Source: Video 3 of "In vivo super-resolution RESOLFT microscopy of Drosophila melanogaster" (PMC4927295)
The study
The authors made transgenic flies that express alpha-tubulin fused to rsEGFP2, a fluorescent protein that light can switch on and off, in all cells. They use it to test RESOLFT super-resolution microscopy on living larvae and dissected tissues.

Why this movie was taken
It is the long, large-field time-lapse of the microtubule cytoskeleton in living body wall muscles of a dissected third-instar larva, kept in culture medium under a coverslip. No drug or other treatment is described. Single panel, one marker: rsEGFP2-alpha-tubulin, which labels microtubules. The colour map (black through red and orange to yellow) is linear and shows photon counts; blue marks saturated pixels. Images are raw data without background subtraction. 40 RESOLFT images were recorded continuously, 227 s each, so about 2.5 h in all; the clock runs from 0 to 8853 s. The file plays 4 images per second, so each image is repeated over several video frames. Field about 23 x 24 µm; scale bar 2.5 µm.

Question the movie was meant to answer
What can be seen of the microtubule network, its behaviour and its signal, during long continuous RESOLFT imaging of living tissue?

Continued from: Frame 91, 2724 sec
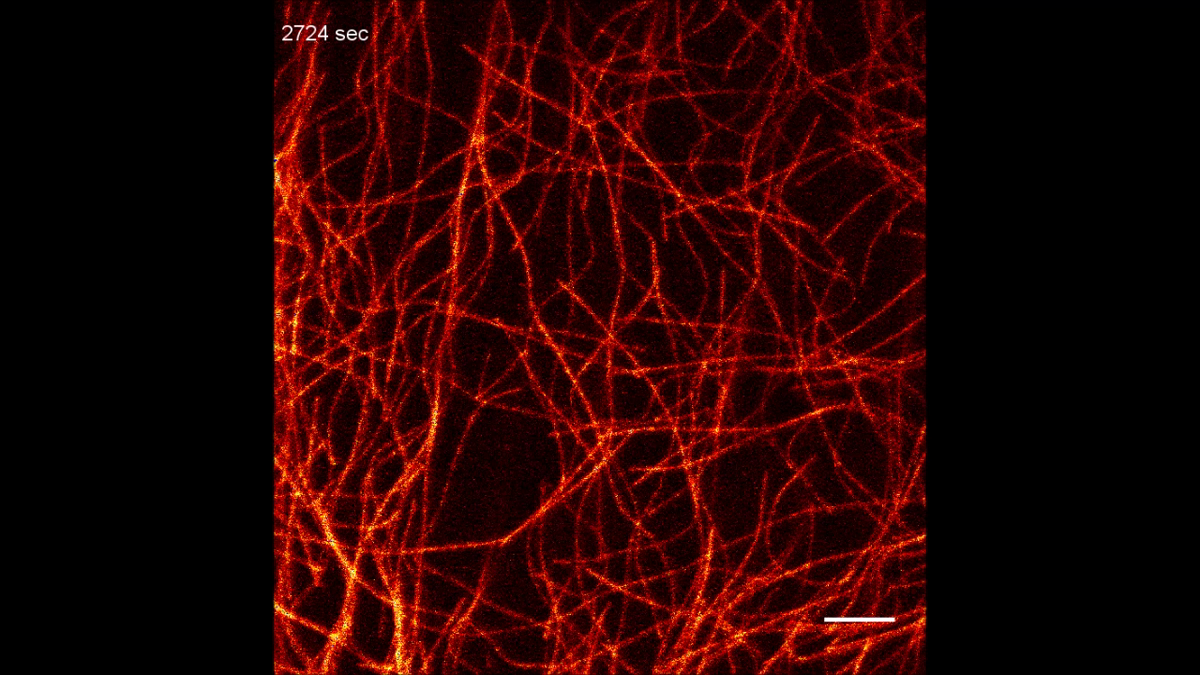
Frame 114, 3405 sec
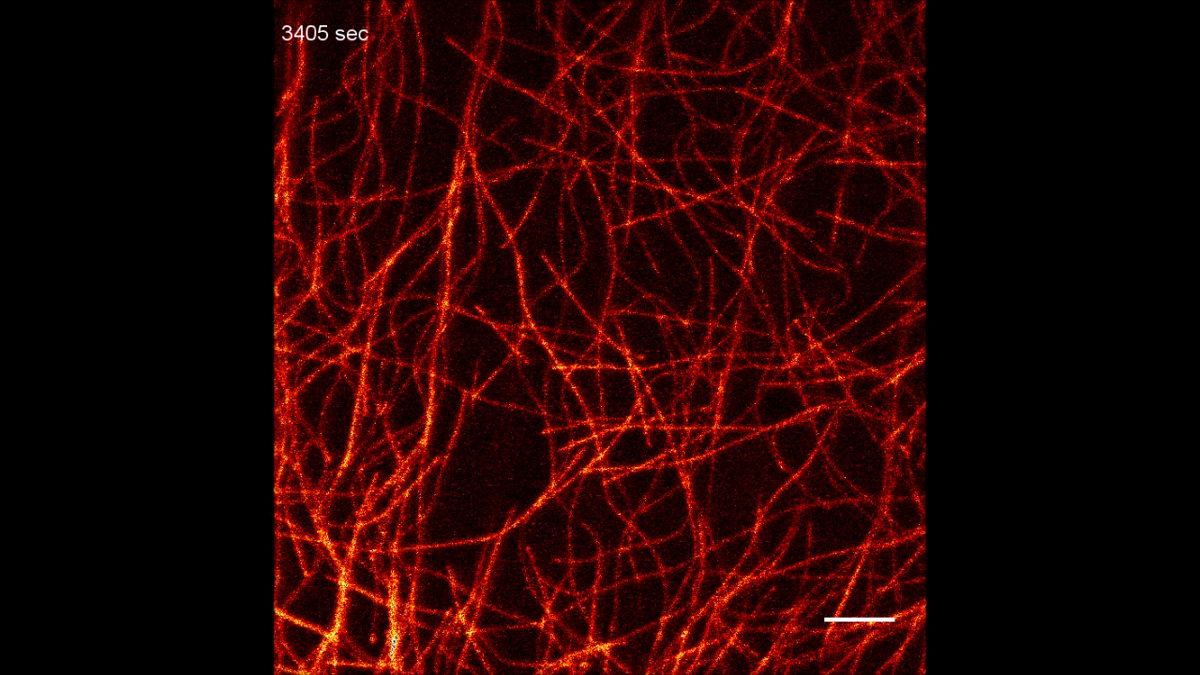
The muscle is still re-pairing and replacing tracks, and its bundles switch partners within one scan. By 3178 sec the pocket's lower rim joins the oblique filament toward the right-hand arch as one smooth, thick curve; by 3405 sec separate strands splay toward the hub again. Zippering and unzipping by crosslinkers or motors would fit, though polymer exchange could contribute.

Assembly follows existing routes. Left of the vertical bundle a free-ended oblique filament is present at 3178 sec, and by 3405 sec the track beside it has thickened and merges with that bundle, probably because polymer grew along it and was captured. A strand below the rim also thickens, partly refilling the region cleared at 2724 sec. Loss continues: a straight oblique track that strengthens at the vertical bundle's fork by 2951 sec is gone at 3178 sec.

The dense upper-left margin thins, but the whole network also slides back left by about 0.3 µm, carrying some filaments out of view, so this is not clear depolymerisation or bleaching.

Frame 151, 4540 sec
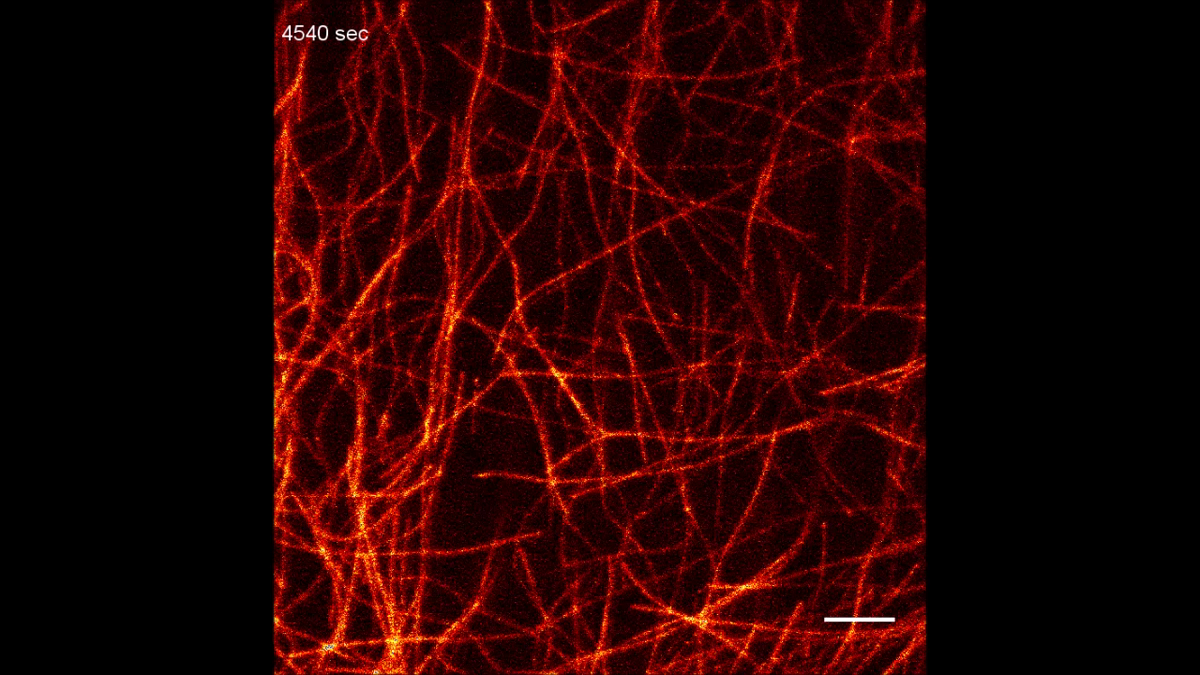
The muscle is replacing a crowded central meshwork with fewer, longer tracks, and one free end can be followed through loss and regrowth. Above the centre, an oblique filament's tip retreats by roughly 2 µm by 3632 sec, then advances toward the left-hand bundles over three scans, about 6 µm at a net 0.5 µm/min. At 4313 sec it meets a thick track and stays there. A fainter filament already lies along its route at 3859 and 4086 sec, so the tip may be growing or sliding along existing polymer. In mouse muscle fibres microtubules grow at about 8 µm/min in bursts of some 12 s (PMC6759837), so if fly muscle is similar this slow advance would average many unseen cycles of growth and shrinkage.

The pocket's lower rim opens by 3859 sec, is partly bridged at 4086 sec, and ends freely by 4540 sec, so that long-lasting bundle has lost its central link. Meanwhile a free end from the right pushes about 1.6 µm into the pocket after 4086 sec, and a new track across its upper-left corner persists from 3859 sec.

Right of the pocket, straight segments now meet at sharp junctions, probably through zippering under tension. Thinning at centre and upper right continues a gradual decline under way since the first scans. Isolated filaments have hardly dimmed since 2724 sec, so polymer loss or some filaments leaving focus explains the recent part better than uniform bleaching.

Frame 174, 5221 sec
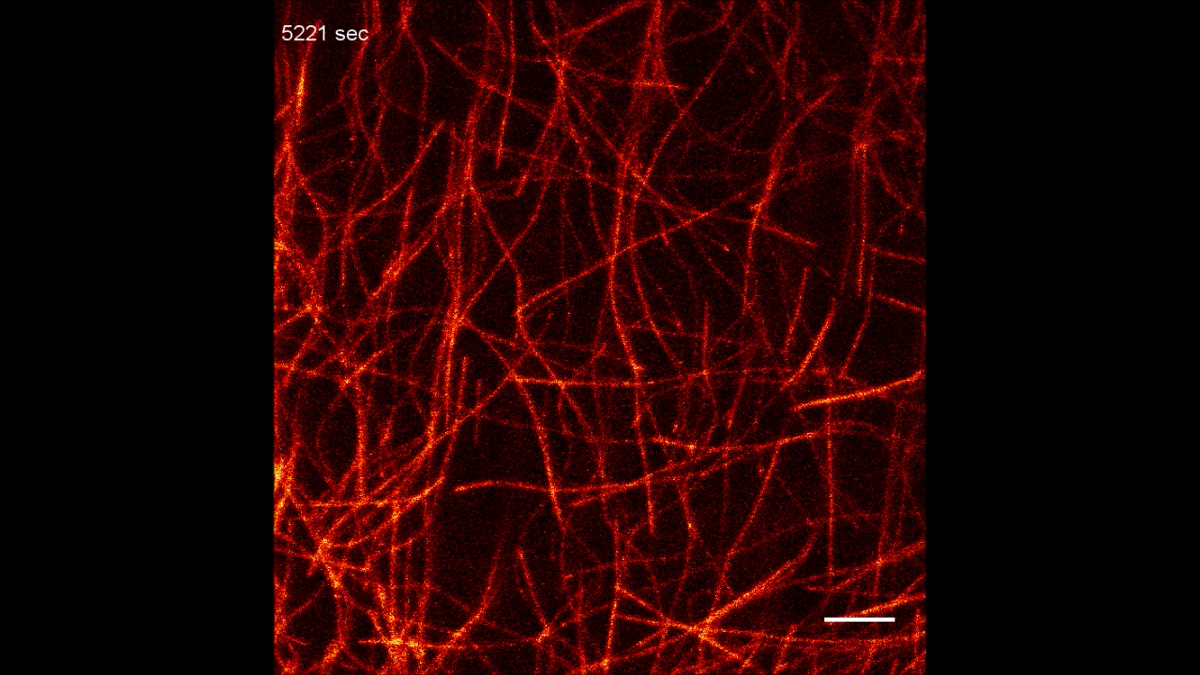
The muscle is opening gaps on the left while building tracks centrally, and neighbouring polymers follow different fates. The filament crossing the pocket's floor retreats about 1.4 µm by 4767 sec, regains a little by 4994 sec, then is almost gone by 5221 sec. That pause before losing at least 5 µm fits brief rescue followed by catastrophe, though defocus could contribute. Above it, the thick free end entering from the right creeps on by only about 0.8 µm in all, perhaps slow bundle growth or sliding.

The long diagonal left-hand bundle loses its lower part at 4767 sec, regains it at 4994 sec and loses it again. Reuse of one path suggests guided regrowth, or repeated movement through focus.

The bright link right of the pocket vanishes by 4767 sec, so its sharp junctions were short-lived. Further right, a vertical track thickens, then reaches several micrometres lower by 5221 sec, probably by polymerisation or joining existing filaments. Such local assembly argues against bleaching alone.

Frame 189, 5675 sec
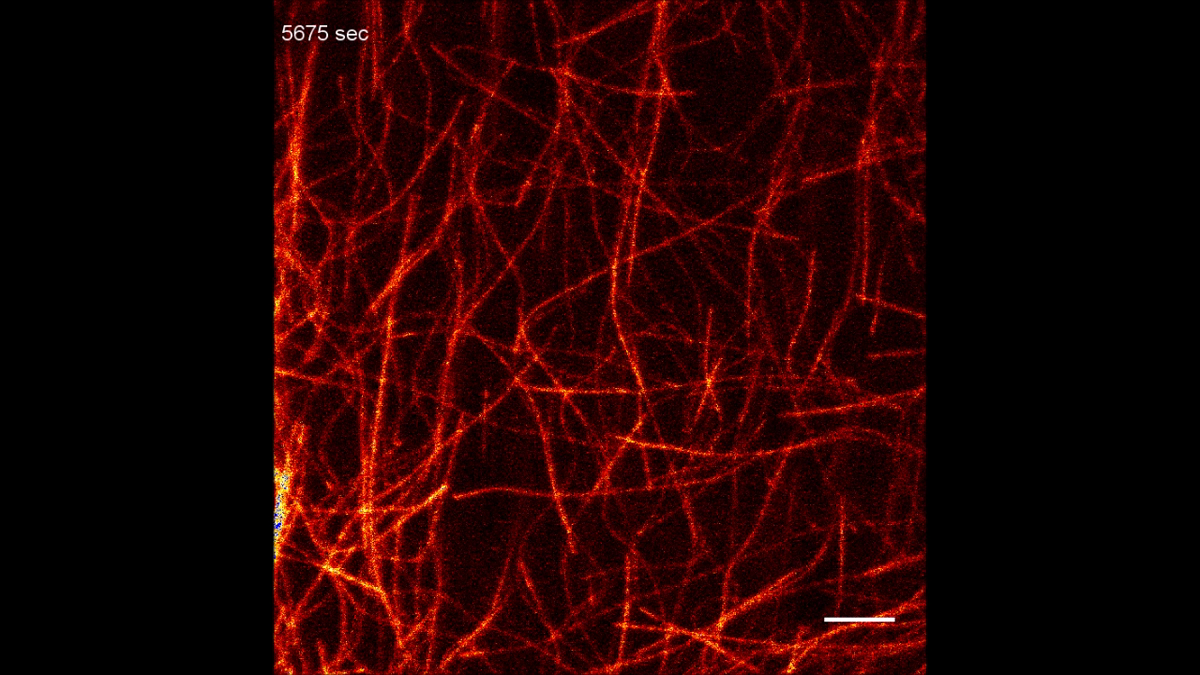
The muscle is assembling long tracks beside others that are collapsing. At lower left, a vertical track thickens by 5448 sec, saturating where it crosses other polymers, and by 5675 sec a straight filament several micrometres long runs into it from above. Growth along existing polymer would explain this best. A neighbouring free-ended filament survives the first scan, then loses about 2 µm, probably by catastrophe.

The thick end that crept across the pocket nearly meets the left-hand bundle at 5448 sec, but a clear gap has reopened by 5675 sec, so close approach did not bring lasting capture.

Near the centre, a descending track loses its lower end while a thick oblique link appears beside it, and short segments become one smooth curve; re-bundling could contribute. Above, a long arc disappears. The left margin now saturates strongly as the tissue drifts right again. A dense band also brightened there around 2270 sec, when the drift last exposed this side, so the bundle is probably sliding into view. Its brightness therefore says little about bleaching of the continuously scanned centre.

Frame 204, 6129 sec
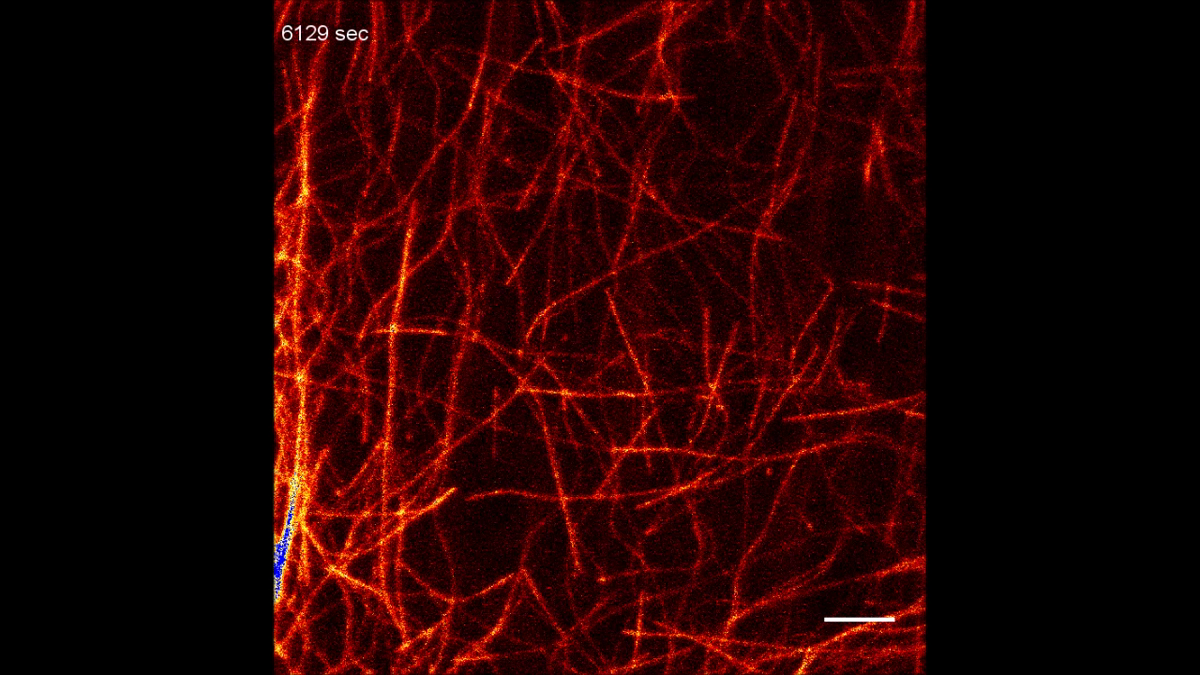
The muscle is now losing whole tracks on the right while a bent filament at lower left is replaced by a bridging track. The filament descending from the tip of the oblique bundle beside the pocket curls into a tight hook by 5902 sec. Compression of a growing or pushed microtubule against an obstacle would produce that. By 6129 sec the hook is gone and a smooth track links the lower-left network to a nearby inverted V, so the hook may have broken or released and been re-routed, or been replaced by new polymer.

At upper right, a long vertical track and the outer several micrometres of an oblique one disappear by 5902 sec, leaving a short splayed remnant; catastrophe or defocus would fit. The central vertical bundle also breaks midway, leaving a free upper end on its lower part. Below it, a free-ended oblique segment appears by 5902 sec and persists.

The two ends facing each other across the pocket still do not join. The left margin brightens further, beyond the slight rightward drift, perhaps because more bundled polymer enters focus.

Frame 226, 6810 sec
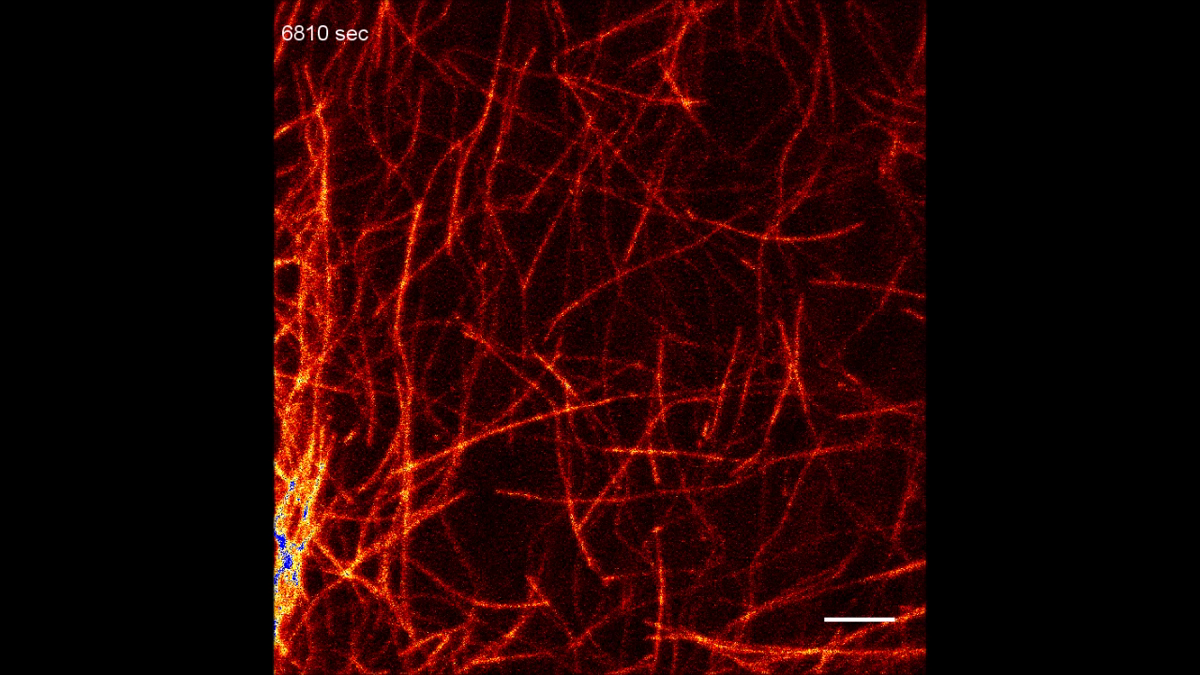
The muscle is consolidating scattered segments into long tracks while individual ends grow and fail. The bright horizontal bundle right of the pocket has lost its left part by 6356 sec. By 6583 sec a smooth arc about 9 µm long runs from the lower-left network over the pocket toward the centre, and it persists. Growth alone could build it in one scan, since that needs about 2.4 µm/min and mouse muscle microtubules reach nearly 8 µm/min (PMC6759837); re-bundling along existing filaments is an alternative.

In the upper network, a free end extends about 2 µm by 6583 sec and is back near its old position by 6810 sec, fitting growth then catastrophe. Nearby, another end gains just over 3 µm in the last scan. A vertical filament at lower centre lengthens more slowly, by about 2.4 µm over three scans. Meanwhile the thick cross-link on the left-hand vertical track vanishes after 6583 sec.

The pocket's facing ends have separated further. The left-margin bundle moves right with the drifting tissue and splays into strands. It still saturates pixels, but because it has only recently come fully into view, this does not show how well filaments in the centre have kept their label.

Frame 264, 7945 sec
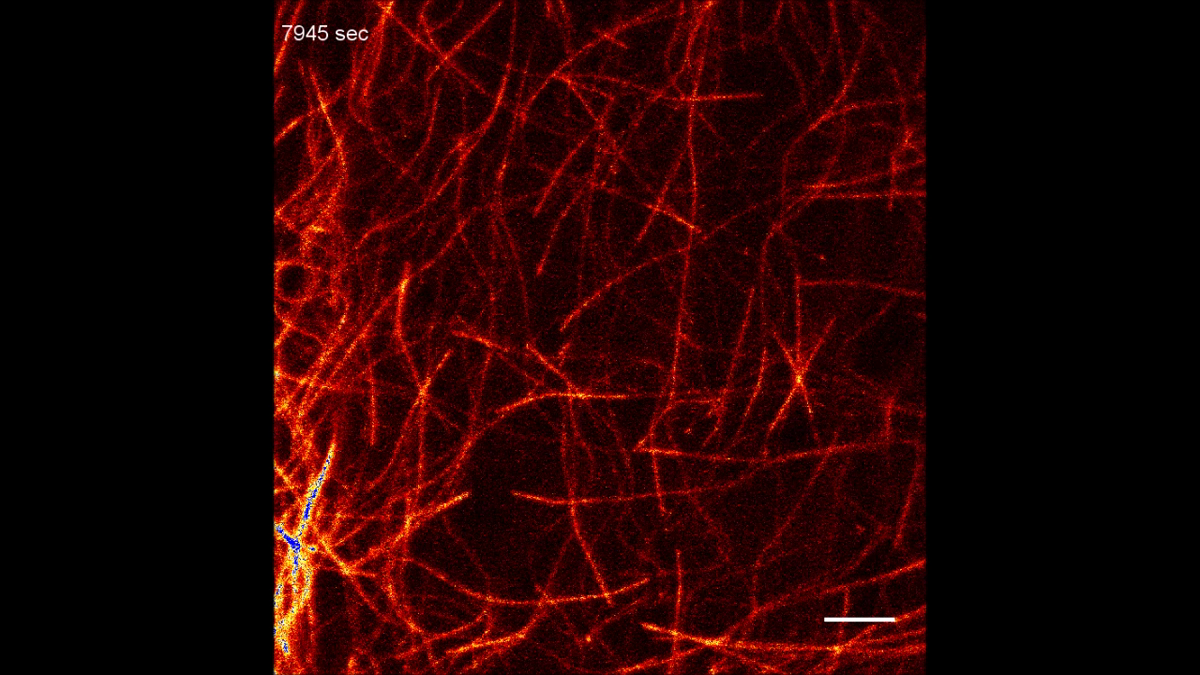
The muscle is building a long vertical route right of the pocket while taking apart the smooth arc over it. By 7264 sec a continuous track runs more than 10 µm down from the upper network, and most of it persists. Joining of existing segments probably contributed. The arc survives that scan but loses most of its signal by 7491 sec. By 7945 sec a curve follows the pocket's upper-left edge instead, suggesting loss of bundled polymer and rerouting.

Individual ends differ in pace. Below the pocket, one advances about 3.5 µm, fastest before 7264 sec, consistent with slow net growth or sliding. In the upper network, another gains nearly 2 µm by 7037 sec, then fluctuates. The right-hand arch first advances about 1.5 µm by 7037 sec, then loses about 5 µm by 7264 sec. Growth followed by catastrophe fits that order, though defocus could hide its outer part.

The splayed left-margin bundle compacts into a tapered tip by 7264 sec, probably by crosslinking. It still saturates pixels, although surrounding strands thin, so dimming is not uniform. The pocket's facing ends remain unjoined.

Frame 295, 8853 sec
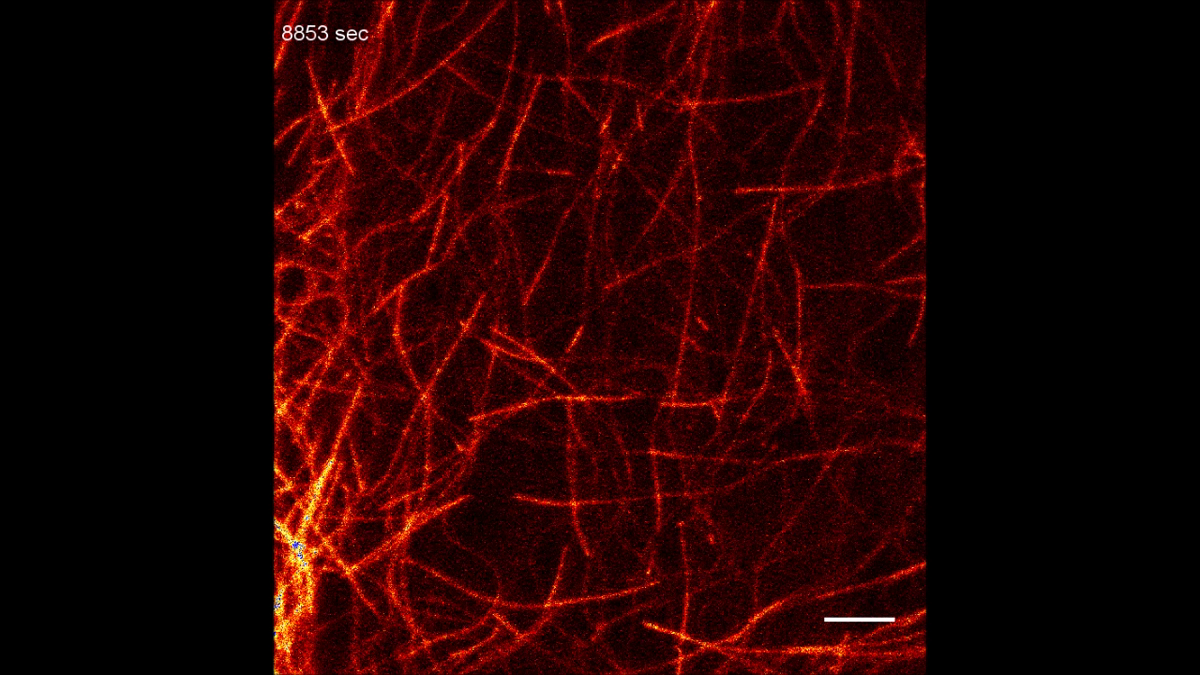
The muscle is still growing and losing microtubules at the last scan, after nearly 2.5 h. Left of the pocket, an oblique free end gains about 2.3 µm, fastest between 8399 and 8626 sec, crosses another track without stopping, then pauses. At upper right, one horizontal end advances about 2 µm, mostly late, while another extends leftward early, then falls back slightly. These uneven paces fit dynamic instability, though sliding could contribute.

Loss runs alongside. The long diagonal left-hand bundle is largely gone by 8172 sec, and only its upper part later returns. The star-shaped crossing at right is reduced to mainly one filament by 8626 sec. A filament descending from the pocket's right side loses nearly 2 µm by 8399 sec. The curve along the pocket's upper-left edge becomes a straighter free end, probably released from its continuation.

The pocket's facing ends never join. The left-margin bundle saturates fewer pixels, through loosening, defocus or modest bleaching, but single filaments remain well resolved.

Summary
The muscle fibre holds a microtubule lattice whose individual polymers grow, shrink and re-pair while neighbours keep their routes. At 0 sec that lattice is dense, with many bent filaments. By 227 sec single tracks have gone while most long filaments and the upper-left hairpin persist; the hairpin lasts until 1589 sec. Free ends advance at apparent net rates of about 0.5-1 µm/min (around 2043 sec and 3632-4313 sec) and others retreat, as dynamic instability would predict, though sliding and defocus could mimic it. Bundles change too: the central horizontal bundle fades by 2497 sec and recovers by 2724 sec, the pocket's lower rim opens from 3859 sec, and an arc forms by 6583 sec, then largely fades by 7491 sec. The centre and right thin gradually from the first scans onward: by 8853 sec the filament length that can be traced there is about 40% of the starting length. The tissue meanwhile drifts about 2.3 µm right and 1.2 µm down, with a pause and partial return between, and a dense bundle at the lower-left margin slides into view. Ends were still moving in the last scans.

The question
Partly answered. Single microtubules and bundles remain resolvable in all 40 scans, and the network keeps remodelling, as the frames at 0, 1362, 2724, 5675 and 8853 sec show. Signal survives, but not unchanged. Isolated filaments in the centre and right lose about a quarter of their brightness by 2724 sec, then stay level while traceable length falls by a further half. Bleaching, defocus or loss of doubled filaments could explain the early dimming; uniform bleaching alone does not explain the later loss, which is polymer loss, focus drift or both. The bright left margin cannot settle this, because it drifts into the field. In the study's faster companion time-lapse, filaments dim by roughly 40% over 40 scans in about 6 minutes, so light dose may matter, though focus was not controlled there either. Mouse muscle microtubules grow at about 8 µm/min in bursts of about 12 s (PMC6759837), so if fly muscle is similar, scans 227 s apart record only net change; true growth rates and catastrophe frequencies are not measured. Without an unimaged control, the movie cannot show that imaging leaves the dynamics unaltered.

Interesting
1. The lower-left margin becomes dense as the centre thins, but this need not be polymer redistribution. The margin brightens when rightward drift reaches 1.9 µm near 2270 sec, dims as the tissue slides back, and brightens again after 5675 sec. The link to drift is clear; what the bundle surrounds is unknown. Test with a larger field, z-stacks and a membrane or nuclear marker.

2. Dimming and filament loss separate in time: brightness falls mainly before 2724 sec, whereas traceable length keeps falling to the end. Declining fibre health, light damage or slow focus drift could each remove filaments. Moderate confidence, because the faintest filaments escape tracing. Test with z-stacks in imaged and unimaged fibres from the same dissection.

3. The pocket left of centre stays sparse though its border is rebuilt, and its facing ends never join (5675, 8853 sec). An organelle or myofibril may exclude polymer, or the ends may be capped. Low confidence on cause. Test with nuclear, mitochondrial and sarcomere markers, and with EB1 imaging at intervals of a few seconds to show which ends grow.

